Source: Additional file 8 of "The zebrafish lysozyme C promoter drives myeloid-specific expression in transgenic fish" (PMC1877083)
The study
The authors use the zebrafish lysC promoter to drive fluorescent proteins in transgenic fish, then examine which cells are labelled and how they behave during inflammation and infection.

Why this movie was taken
It is one of three cell-tracking movies from a higher-resolution wounding assay. A small scalpel incision was made in the ventral fin of an anaesthetised 6 days post fertilization lysC::DsRED2/fli1::EGFP larva, mounted in agarose and kept at 29°C. DsRED2 (red) marks cells with lysC promoter activity; EGFP (green) marks the vasculature. Single panel: the first frame is a greyscale transmitted-light view, the last is fluorescence. The white polygon at the bottom outlines the injury; the blue line is the path of one tracked DsRED2 cell. Frames are confocal Z-stack projections, one per minute; the printed clock runs from 5 to 137 min (zero is probably wounding, not stated for this movie). Playback 7 frames/s. No scale bar.

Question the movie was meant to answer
How does an individual labelled cell move over time in relation to the wound and the vasculature?

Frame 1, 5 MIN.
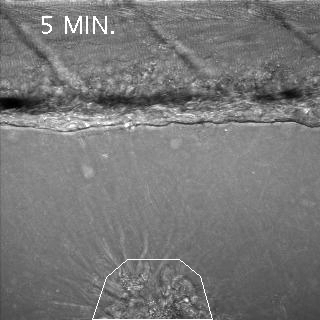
The ventral fin of this larva has just been cut, and the tissue is at the very start of its inflammatory response. The fin fold is two thin epidermal sheets around a sparse, collagen-rich matrix, and at this age it normally lacks blood vessels. Leukocytes bound for a wound there must leave the trunk side or already be in the fin, then crawl through the matrix. In the trunk, muscle segments divided by oblique boundaries lie above a granular zone of rounded cells, probably the caudal vein region and its blood-forming tissue, a known leukocyte reservoir in larvae. Dark melanophores line its ventral edge.

In other work, damaged cells release ATP and hydrogen peroxide within minutes, helping to recruit neutrophils first. The lysC promoter drives DsRED2 in myeloid cells, mainly neutrophils and some macrophages, while fli1::EGFP marks endothelium, so the movie can test where one such cell travels relative to vessels and wound.

At 5 min, crumpled, disorganised tissue fills the outlined injury, and folds radiate from it into otherwise smooth fin, suggesting that the epithelium is being pulled inward, by contraction or by the cut's distortion. Transmitted light does not identify lysC cells, and no track has been drawn, so recruitment cannot yet be judged.

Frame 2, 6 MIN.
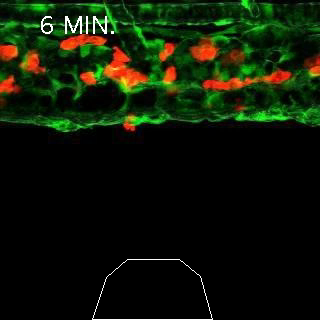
At 6 min the labelled myeloid cells on view are still held in the trunk, and none appears in the open fin or wound. This is the first fluorescence view, so the cells' appearance reflects the switch in imaging, not sudden recruitment. DsRED2 cells cluster among the fli1::EGFP endothelial network in the granular zone, supporting the idea that it is caudal blood-forming tissue and a leukocyte reservoir. Some are rounded, others stretched along vessels, but one time point cannot show whether they lie inside or outside the vessel walls.

The fin background is blanked to zero in the fluorescence view, so the missing EGFP cannot show that the fin is avascular; that rests on what is known of larval fins, in which any responder must crawl the last stretch through tissue. For the same reason the pale round spots seen in the fin at 5 min cannot be ruled in or out as labelled leukocytes.

One lobed DsRED2 cell, or a tight pair, straddles the ventral trunk edge on the wound side, where a bright granular body sat a minute earlier. It was probably already there and is well placed to leave first, though no movement or track is visible yet.

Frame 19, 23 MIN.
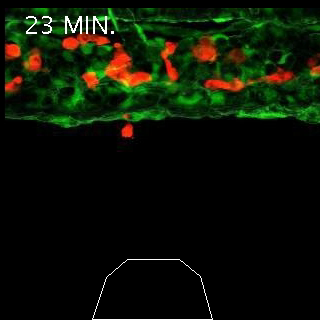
The first labelled myeloid cell has left the trunk and entered the fin matrix, but then stalls. It is the cell that straddled the trunk edge: by 9 min its body extends into the fin with DsRED2 still at the edge behind it, and by 15 min it is clear of the fli1::EGFP-lined margin and compact. This looks like amoeboid crawling, with the front pushing out and the rear then pulling free. From then to 23 min it changes outline but stays about one cell length from the trunk, far from the wound. It may be sampling a weak or noisy cue, though nothing here shows the signal. The small DsRED2 spot at the edge at 23 min could be a follower or a trailing process.

Most reservoir cells only reshape in place; two neighbours stretch into contact. Early recruitment is therefore selective, perhaps favouring cells already at the margin. The caudal vein spaces look more filled with EGFP, but focus drift could explain that.

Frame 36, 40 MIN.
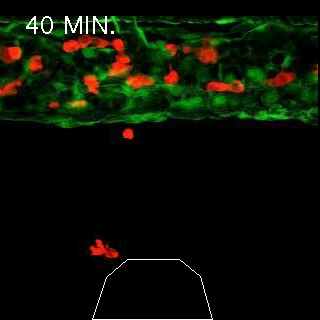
The first labelled myeloid cell to reach the wound does not come from the trunk reservoir in view. At 30 min a DsRED2 cell pokes in at the distal limit of the field, and by 31 min it lies elongated inside the injury. By 33–34 min it has moved about one and a half of its own stretched lengths toward the trunk; it then lingers with a ruffled outline until 37 min, straddles the border at 38 min and lies just outside from 39 to 40 min. It may have come from elsewhere in the fin or along the cut edge. The fast–pause–fast crawling suits a neutrophil-like cell, and its exit shows that arrival need not mean retention, perhaps because it is searching among competing cues. Its branched form at 40 min could be one cell or two.

The marginal cell still stalls: it is joined to the trunk edge at 24–29 min, then rounds up, so the 23-min edge spot was probably its own process rather than a follower. In the reservoir, two joined DsRED2 bodies separate, and small labelled bodies appear more ventrally from about 34 min, by movement or focus change.

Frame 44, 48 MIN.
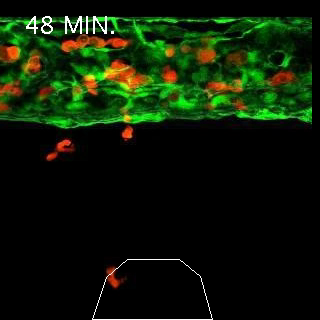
The first labelled myeloid cell to reach the wound turns back and re-enters it, so its exit by 40 min was a detour rather than a departure. It is still branched outside the border at 41 min, draws into one elongated body across it by 43 min, then extends processes into the injury and lies mostly inside by 48 min. The single outline at 43 min favours one cell, though overlap of two is possible. Such a reversal suggests renewed sensing of a local wound cue, or random searching; the signal itself is not visible.

A second DsRED2 cell is now in the fin near the trunk, lobed and stretched. A faint body at the field's edge in the fin at 45 min and a small one nearer this cell at 47 min are probably the same cell, barely detected at the weaker signal of those minutes. If so, it entered from fin beyond the field and was moving toward the trunk, not out of it.

At 48 min an abrupt focus or gain change reveals many trunk cells, so these are not new recruits. DsRED2 spots again link the marginal cell to the trunk edge, so its earlier rounding may partly reflect lost focus.

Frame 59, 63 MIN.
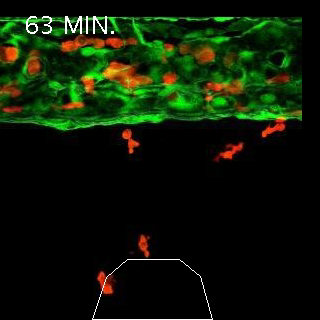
Recruitment across the fin now succeeds: the second labelled myeloid cell, which probably entered from fin beyond the field, turns and crosses to the wound. It lingers near the trunk until 51 min, branches at 53 min as if testing several directions, then stretches wound-ward, running down the wound's flank by 57 min and touching the border by 58 min. That is about four stretched cell lengths in seven minutes. This switch from probing to directed crawling suggests a guidance cue it can now read, though none is visible.

The earlier arrival does not settle. It straddles the trunk-facing border at 51–55 min, leaves by about a cell length at 56–57 min as the newcomer arrives, returns at 58 min and ends just outside at 63 min. The two nearly touch at 61 min, then separate; their positions and signal balance suggest that they keep their identities, but a swap is possible.

More cells follow. A DsRED2 cell slips along the fli1::EGFP-lined margin at 55–56 min and is in the fin by 57 min; a second overlaps it, and by 63 min one lies well into the fin while the other stays near the edge. The stalled marginal cell loses its edge spot and has a lobed extension toward the wound, either a new front or an emerging second cell. Most of the reservoir stays put, so recruitment remains selective.

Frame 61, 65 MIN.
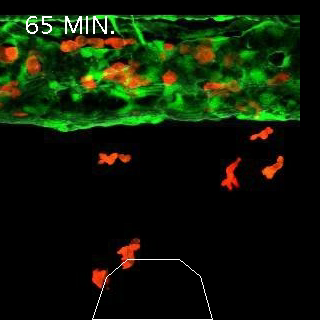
The labelled myeloid cells now enter the fin in greater numbers while the early arrivals keep patrolling the wound edge. The long-stalled marginal cell, or pair, reaches wound-ward at 64 min and lies clear of the trunk by 65 min as linked lobes spread parallel to it. On the other flank, the edge cell frees itself from the fli1::EGFP-lined margin, and its neighbour changes from teardrop to forked. That fork suggests competing protrusions before a direction is chosen. A third DsRED2 cell appears nearby at 65 min; the teardrop may have been two overlapping cells, and the trunk view shifts focus then, so its origin and the exact pairings are uncertain.

The upper wound cell dips inside at 64 min and straddles the border's corner at 65 min, while its neighbour rounds up just outside. Faint bodies between them at 64 min may be thin processes or fragments.

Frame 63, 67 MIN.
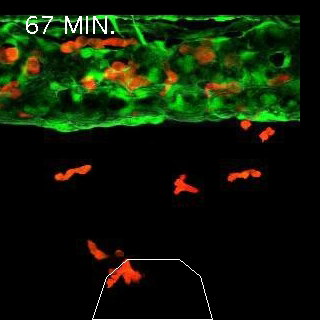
Recruitment from the trunk is now caught in the act. A DsRED2 cell that lay just inside the fli1::EGFP-lined margin at 65 min pushes a small lobe into the fin at 66 min and is round and outside by 67 min. So crossing can take about two minutes, though which layer it penetrates is not resolved. Inside the reservoir, one rounded cell stretches ventrally, perhaps beginning to mobilise.

The forked cell runs several cell lengths, mostly parallel to the trunk, with a broad lobed front and tapered rear; another follows a similar course. The once-stalled marginal cell also moves along the trunk, slightly distally but away from the wound's flank. Its continuous outline now favours one cell over a pair. Fast crawling therefore need not aim straight at the injury; matrix geometry or local cues may steer it.

At the wound, a forked DsRED2 mass extends inside while an elongated cell lies outside. Overlap obscures identities, but the persistent pale spot looks more like a fragment than a process.

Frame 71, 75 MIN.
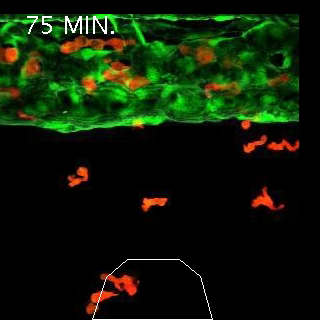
The forked fin cell turns its sideways run into wound recruitment. It bends distally after 68 min, covers about three cell lengths as a compact or comma-shaped body, reaches the border by 72 min and merges into the cluster there. The earlier run parallel to the trunk was therefore part of its approach. The labelled cell behind it follows a similar course more slowly, so they may share a matrix path or a cue.

At the wound, separate bodies at 68 min show that the forked mass was probably two overlapping cells. They repeatedly touch, part and cross the border without settling. Neutrophils elsewhere release signals that attract others; these contacts are compatible with that but could be chance.

Supply has two routes: two cells crawl in from fin beyond the field after 71 min, while a DsRED2 body reaches the fli1::EGFP-lined margin by 74–75 min, perhaps starting to exit. The recently emerged round cell stays put, and the once-stalled cell merely shuttles, so entering the fin does not guarantee pursuit.

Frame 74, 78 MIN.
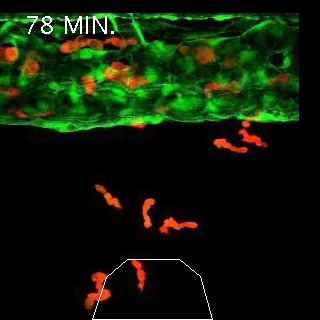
Three labelled myeloid cells in the mid-fin now turn toward the wound's trunk-facing side, in different phases of the same crawling cycle. The fastest, which probably came from fin beyond the field, covers two to three cell lengths in three minutes. Its front splits into two prongs at 77 min and the body continues on the wound-ward side by 78 min, consistent with competing protrusions from which one wins. The middle cell extends a wound-ward process at 76 min, partly withdraws it, then re-extends while its rear hardly moves: probing before commitment. The third pushes out a thin process by 77 min and its body follows. Their convergence from different sides suggests a cue centred on the injury, though the cue itself is unseen.

In the wound, the DsRED2 cluster separates: one cell stretches toward the trunk-side border while the others bunch at the flank, again without settling. Near the trunk, two cells touch, overlap and part, so their identities may swap. The body at the fli1::EGFP-lined margin now protrudes slightly, supporting the start of an exit.

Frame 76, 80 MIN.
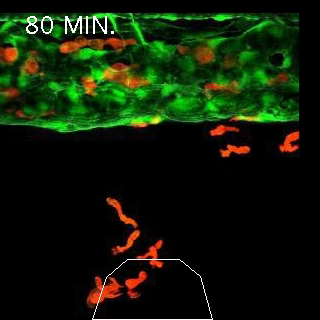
The converging myeloid cells now reach the wound. The lead DsRED2 cell swings from lying roughly parallel to the trunk to pointing wound-ward by 79 min, and by 80 min it meets the trunk-facing border, one arm running along it and another lobe inside. The fork suggests that competing fronts persist even on arrival. The middle cell's rear now follows its front, completing the committed crawl, but it veers toward the crowded flank with a split tip. The third barely advances until 79 min, then stretches until its front nearly meets the middle cell's rear. They may share a path or a relayed signal, though chance alignment is possible.

At the flank, the clustered cells fan broad, frayed protrusions into the wound. The solitary wound cell shortens, then re-extends; the small body beside it may be a thinly connected process or a fragment.

Near the trunk, another cell enters from beyond the field. A second DsRED2 body reaches the fli1::EGFP-lined margin, while its neighbour's protrusion flattens, weakening the suggestion that it was exiting.

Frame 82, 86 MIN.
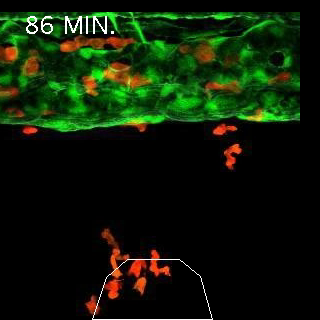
The wound now holds most of the labelled myeloid cells that have crossed the fin, but they keep searching rather than settling. The third DsRED2 cell catches up with the middle one by 81 min, and both reach the border's corner by 83 min. One of them, probably the third, dips inside at 84 min and backs out at 85 min; by 86 min a slender cell extends trunkward, though contacts make its identity uncertain. The lead cell instead stays astride the border, bent into an L with a frayed inner end, perhaps adhering or balancing competing cues. The solitary wound cell joins the flank cluster by 81–82 min, and the cluster then breaks into separate cells, so these contacts are brief.

Near the trunk, the cell seen entering at 80 min leaves the field again by 83 min. Another arrives along the fli1::EGFP-lined margin and rounds up outside it by 85–86 min. One marginal body keeps a small lobe in the fin without exiting, while the other shortens, so reaching the edge does not ensure departure. The lower shuttling cell bends wound-ward only at 86 min.

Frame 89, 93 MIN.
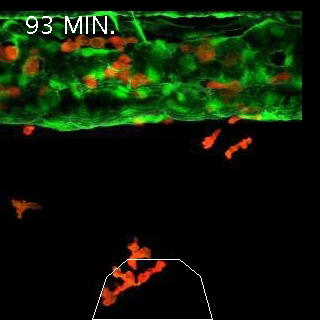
Arrival at the wound is still reversible: the labelled myeloid cells leave the border, search and come back. The slender DsRED2 cell that was stretching trunkward lies about a cell length outside by 87 min, then turns and is back at the crowded corner by 89 min. Another lies just outside the trunk-facing border at 91 min and dips one end inside at 92 min. Inside, cells repeatedly bunch and stretch, forming a touching chain by 93 min. The return supports local retention by a wound cue, perhaps reinforced by neighbours, although random search could look similar.

A dim, forked cell in the fin on the crowded flank at 93 min could be the similarly dim cell that stretched out of that corner at 92 min and is gone from it now. That would need about two and a half cell lengths in one minute, roughly twice the fastest step of the cells that can be followed clearly, so a newcomer from beyond the field remains possible.

Near the trunk, the shuttling cell stretches wound-ward at 87 min but bends back by 92–93 min, so its turn was not commitment. Its neighbour moves away from the fli1::EGFP-lined margin, where another DsRED2 body now appears, possibly exiting; the trunk focus also shifts.

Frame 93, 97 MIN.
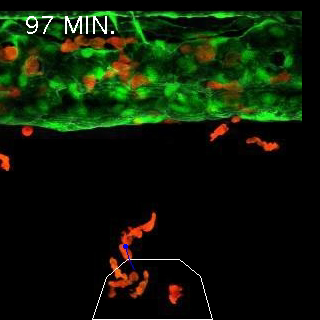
The wound begins to release individual myeloid cells. The authors start their track here: the chosen DsRED2 cell is inside the injury at 95 min, straddles the border's corner at 96 min and is just outside by 97 min, stretched trunkward. Other zebrafish work describes neutrophils migrating back from wounds, perhaps as they lose sensitivity to the attractant or a retention cue fades [PMC6684839]. Two minutes cannot separate that from the reversible excursions seen earlier.

A second cell has already left: V-shaped outside the border at 95 min, it moves farther trunkward by 96 min, then elongates until its wound-facing end touches the tracked cell, which may let them exchange cues. Meanwhile another cell breaks from the chain and crawls alone deeper into the wound, so whatever drives exit does not act on all cells at once.

The dim forked flank cell leaves the field by 96 min instead of crawling to the wound. The cell at that edge at 97 min is nearly twice as bright, so it is more likely a different cell arriving than the same one returning. The shuttling cell near the trunk moves farther off, parallel to it.

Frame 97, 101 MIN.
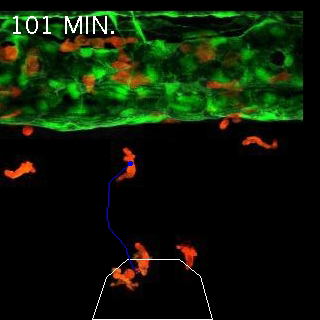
The tracked myeloid cell now makes a sustained retreat, crossing about two-thirds of the gap to the trunk in four minutes, well beyond the earlier brief excursions. It stretches trunkward behind a forked front at 99 min, then folds and spreads a frayed side lobe at 100 min; by 101 min it has moved toward that side, so the lobe probably became its new front. Such fast, polarised crawling argues against a spent or dying cell, and suggests active reverse migration, although random searching remains possible. It has not reached the fli1::EGFP-lined margin.

Its contact partner does the opposite, folding back by 98 min and straddling the wound border from 99 min. Neighbours thus respond differently to much the same surroundings, perhaps through different receptor sensitivity, but their contact at 97 min leaves a swap possible. The solitary wound cell stretches to the opposite corner at 100 min and is almost wholly outside by 101 min. Near the trunk, a DsRED2 cell moves back to the margin, so retreat also occurs far from the wound.

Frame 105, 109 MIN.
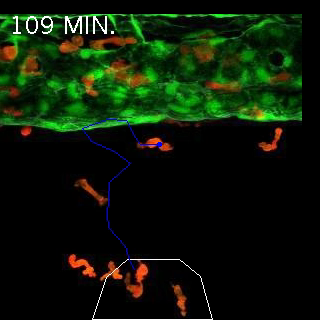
The wound now loses and gains myeloid cells at once, and the tracked cell shows that return to the vasculature need not be final. It reaches the fli1::EGFP-lined margin by 104 min, follows it until 106 min, and is back in the fin by 107–108 min. Brief re-engagement with vessel-associated tissue, perhaps using endothelium as a surface to crawl along, would fit; the projection cannot show whether it entered a vessel.

The cell leaving the wound's opposite corner also retreats, crossing the gap to the margin by 105 min, and at 106 min only a small lobe of it shows there. The cell that re-emerges at 107 min does so beside the tracked cell's last position and has its balance of the two channels rather than the other cell's, so it is probably the tracked cell, while the other has passed into or behind the trunk margin.

Meanwhile, a bright fin cell crawls steadily to the wound's flank and a slender, dim newcomer enters wound-ward, so recruitment continues despite departures. At the border, a thin hooked process reaches along the injury at 102 min; a dim body at its tip by 103–104 min then moves deeper. Its weaker DsRED2 suggests a separate cell that had been hidden in the cluster and crawled out behind the hook as its leading front.

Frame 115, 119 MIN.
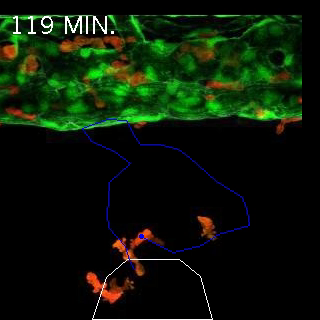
The tracked myeloid cell abandons its retreat and returns almost to where it started, so leaving the wound was part of a loop rather than a one-way exit. From the trunk side it crawls obliquely several cell lengths toward the opposite flank by 114 min, swings wound-ward by 116 min, then runs alongside the trunk-facing border to near its exit corner by 119 min. This weakens the earlier reading of lasting reverse migration: the cell probably remained responsive to a wound cue, although its identity across the margin is likely rather than certain.

The dim solitary wound cell does the reverse, stretching trunkward at 112 min, lying outside by 113 min and moving farther by 116 min, before lingering. A dim cell at the corner by 111 min is probably the slender newcomer; it shuttles across the border.

The brighter flank cell crosses partly inside. Near the trunk, the shuttling cell that had once turned wound-ward gives up: it draws trunkward from 118 min and rejoins the fli1::EGFP-lined margin by 119 min, so a labelled cell can enter the fin and go back without reaching the injury. The round cell is gone from the fin, perhaps also back into the trunk.

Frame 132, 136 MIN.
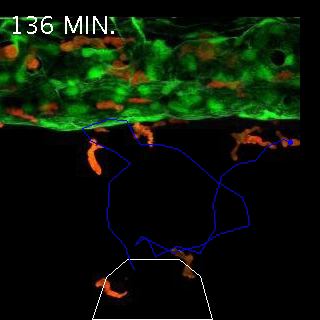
The balance now shifts from recruitment to departure: individual labelled myeloid cells leave the wound one after another, and by 136 min only two remain in or astride it. A bright cell goes first, clearing the border's corner at 120 min and climbing near the tracked cell's first route to reach the fli1::EGFP-lined margin by 128 min. A dimmer cell follows it from the same corner at 123–124 min and meets it end to end at 129 min. The formerly solitary cell crawls back almost to the tracked cell along the border by 122 min, then also turns trunkward and nears the margin by 127 min.

The tracked cell lingers at the border and dips toward the injury at 125 min, then runs along the trunk-facing side to the opposite corner by 127–128 min and crawls trunkward. By 136 min it is near other DsRED2 cells close to the trunk, but it is not shown entering a vessel. Its return by 119 min was thus a pause between two retreats, so reverse migration regains support, though another reversal remains possible.

Another bright cell straddles the corner at 129–130 min, is outside by 131 min and nears the margin by 136 min, again close to the tracked cell's first route. Shared matrix paths could explain this. Contacts near the trunk blur identities. A fading wound cue or receptor desensitisation could drive this staggered exit. The two remaining cells still reshape, so release is uneven.

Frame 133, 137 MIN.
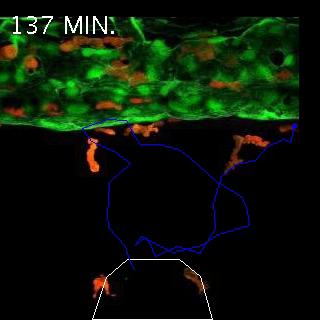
The tracked myeloid cell ends the movie closing on the vasculature: in one minute it turns from crawling parallel to the trunk to moving straight toward it. Its DsRED2 body now lies just beneath the fli1::EGFP-lined margin, at the edge of the field. This strengthens the case for a second retreat, but the cell is not seen crossing an endothelial wall, and its first visit to the margin proved temporary.

Another cell at the margin draws its fin-ward arm back and flattens along the trunk, perhaps using that boundary as a crawling surface. A dim neighbour does the opposite, extending a frayed process toward the wound, so the cells near the trunk are not all retreating.

At the wound, the dim cell pulls in its trunkward end and lies mostly inside, while the brighter one withdraws its inner process and bunches astride the border. Net departure therefore comes from individually reversible searching, probably with weakening retention, rather than a synchronised exit. The cue itself remains unseen.

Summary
A fin cut draws lysC-positive myeloid cells out of vessel-rich trunk tissue, and out of fin beyond the field, through matrix to the injury. At 6 min the DsRED2 cells on view lie in the trunk, one straddling its edge. That cell enters the fin by 15 min but stalls. The first two cells to reach the wound, at 30–31 and 57–58 min, both probably come from fin outside the field. A cell from the trunk margin arrives only at 72 min. Recruitment then builds: another cell emerges from the margin at 65–67 min, and several converge on the injury at 75–83 min. They crawl in an amoeboid way, forking, pausing and stretching. At the wound they touch, part and cross the border without settling. From about 95 min individual cells leave while others still arrive, so the labelled area in the wound declines only slowly until about 120 min. Net loss then follows as at least five cells retreat, and by 136 min only two remain in or astride the wound. Most reservoir cells stay in the trunk throughout. The balance probably reflects attraction with weak retention, but no guidance signal was imaged.

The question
Partly answered. The tracked cell leaves the wound at 95–97 min, crosses most of the gap by 101 min and reaches the fli1::EGFP-lined margin by 104 min. It follows the margin, re-enters the fin by 107–108 min and returns to the wound border by 119 min. It lingers, dips toward the injury at 125 min, then retreats and lies just beneath the margin at 137 min. The movie therefore clearly shows bidirectional travel between wound and vessel-associated tissue. It does not show entry into a vessel, since projections hide depth, and the fin background is blanked, so fin vessels cannot be judged. At 105–107 min a second retreating cell is nearby, but the re-emerging cell matches the tracked one in position and signal balance, so the track is probably right. The tracked cell's arrival at the wound was not followed. The authors' companion tracks come from this same recording: one cell goes from margin to wound and back to the margin by 106 min, and another enters the fin, turns wound-ward once and returns by 119 min without arriving. They show a range of behaviours but are not independent animals.

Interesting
1. Mobilisation is selective: a few cells at the margin or already in the fin respond, while most of the reservoir only reshapes. Position, maturity or cell type could decide this. I am fairly confident of the pattern, not the cause. Photoconverting marginal and deeper cells, with neutrophil and macrophage reporters, would test it.

2. Wound exit is staggered and reversible. Contacting neighbours part in opposite directions at 97–101 min, and the tracked cell loops back. This could mean differing receptor sensitivity rather than a global loss of cue; in other zebrafish wounds Cxcr1 favours clustering and is quickly desensitised, while Cxcr2 sustains bidirectional motion and dispersal [PMC6856356]. Confidence is moderate, because identities may swap in the wound cluster. Sparse photoconversion with 3D tracking, combined with blocking chemokine receptors such as Cxcr2, would test it.

3. Cells often crawl along the trunk boundary, and some follow similar fin routes (67–75 min; two bright cells retreating at 120–124 and 131–136 min near the tracked cell's first route). Matrix fibres or the boundary could guide them. Confidence is low, as few cells were seen. Imaging collagen alongside the cells and comparing tracks with randomised paths would test it.

